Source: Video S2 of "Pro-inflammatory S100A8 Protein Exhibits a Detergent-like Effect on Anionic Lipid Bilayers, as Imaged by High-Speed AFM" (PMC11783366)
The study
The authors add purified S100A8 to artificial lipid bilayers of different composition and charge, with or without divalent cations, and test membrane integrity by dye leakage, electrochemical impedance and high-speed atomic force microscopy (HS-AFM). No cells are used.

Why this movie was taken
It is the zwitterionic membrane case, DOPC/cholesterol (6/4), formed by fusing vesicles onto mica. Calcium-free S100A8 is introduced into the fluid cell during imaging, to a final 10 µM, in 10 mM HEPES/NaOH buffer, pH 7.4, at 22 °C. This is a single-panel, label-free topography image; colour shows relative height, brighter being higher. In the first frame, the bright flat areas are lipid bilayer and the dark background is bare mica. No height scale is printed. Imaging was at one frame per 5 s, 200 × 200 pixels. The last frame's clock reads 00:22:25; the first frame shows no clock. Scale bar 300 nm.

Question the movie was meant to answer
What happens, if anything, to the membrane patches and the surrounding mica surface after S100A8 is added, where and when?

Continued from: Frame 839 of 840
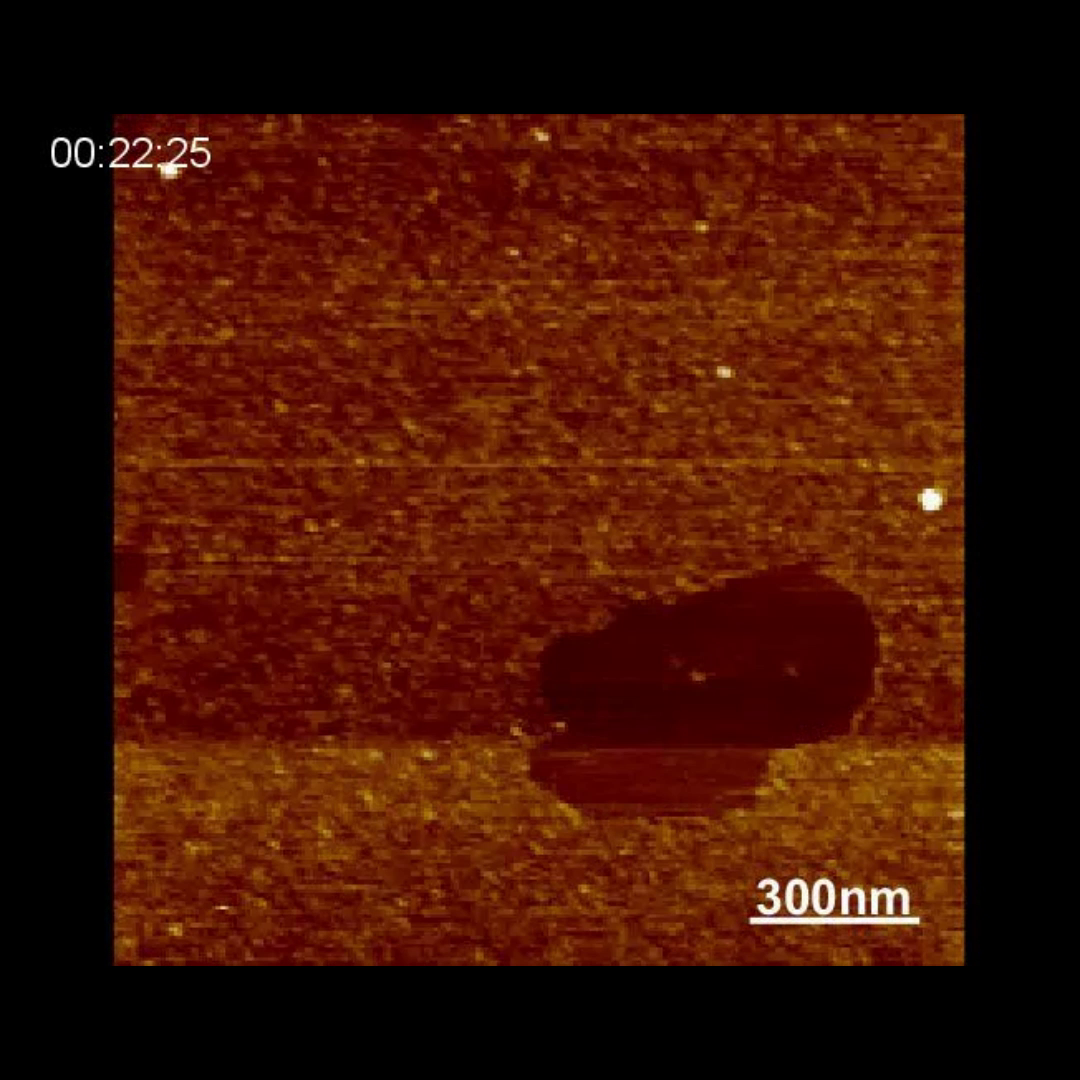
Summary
A fluid, uncharged DOPC/cholesterol bilayer and bare, negatively charged mica compete for the same dissolved protein, S100A8. The bilayer loses lipid from its rims while its interior stays sealed. The large patch shrinks from about 0.33 to 0.23 µm², roughly a third of its area, fast at first and then more slowly (time constant about 4 min), and almost stops by 10:00. Smaller patches shrink proportionally faster. The retreat begins about 25 s before the clock and continues at the same pace across it.

The surface is lost completely at 0:05–0:10, the likely moment of addition. Tracking degrades again from 2:20, with contact lost around 3:25 and 4:30. By 4:50 deposits, probably S100A8, cover about twice as much mica as at 2:10. They crowd into a low grain by about 8:50, with a few taller deposits that come and go. From about 10:45 the bilayer's step above the mica shrinks steadily, vanishes near 17:40 and then reverses. By 19:55 a dense grainy layer appears to stand above the bilayer. At 22:25 the patch is still smooth and continuous, about 610 nm wide.

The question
Partly answered. After addition the patches are not broken up or visibly perforated, but they do erode from the edge: the large patch loses about 30% of its area between 0:00 and 10:00, then keeps the rest. Material builds up on the mica instead, visibly from about 4:50, and tops the bilayer after 17:40. The clearest evidence is the contrast within single scans at 10:20, 15:45 and 19:55–22:20.

Whether S100A8 causes the edge loss is open. Against it, loss starts before the clock and does not speed up at addition. For it, a patch in a companion movie with a different, DOPS-containing membrane held its area for about a minute before addition, then eroded away from its rim within about 2.5 min. A cell-penetrating peptide also erodes neutral bilayers from their boundaries [PMC12735085]. Frames 2:20–4:35 are mostly unreliable. The movie cannot identify the adsorbed material, exclude small pores or a thin, mobile coat on the lipid, or give a calibrated layer height. A longer buffer-only control is missing.

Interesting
1. The mica layer apparently outgrows the bilayer. The lipid part of a DOPC bilayer is about 4.5 nm thick [PMC3588056], so S100A8 may stack, stand upright or oligomerize on the mineral. Mica also fills with similar grain after 10 min or more beside other membranes in the companion movies, so the layer does not depend on this lipid. The reversed order is clear; its cause is moderately uncertain, because uneven tip compression could contribute. Calibrated height profiles, scratching a window in the layer and varying force would test this.

2. Three particles keep their spacing throughout on a bilayer expected to be fluid, and a fourth disappears about when the retreating rim closes in on it. They may be trapped vesicles or defects tied to the mica. Their immobility is clear, their nature a guess. Fluorescent lipid with FRAP, or softer supports, could separate anchoring from low fluidity.

3. Rim loss slows to a halt with two thirds of the patch left, as mica deposits accumulate. The protein may fence in the lipid, a limited edge attack may have run its course, or the rim may have reached a stable, pinned shape. Confidence is low. Matched imaging with buffer alone, or with an inert protein that also adsorbs to mica, would distinguish these.

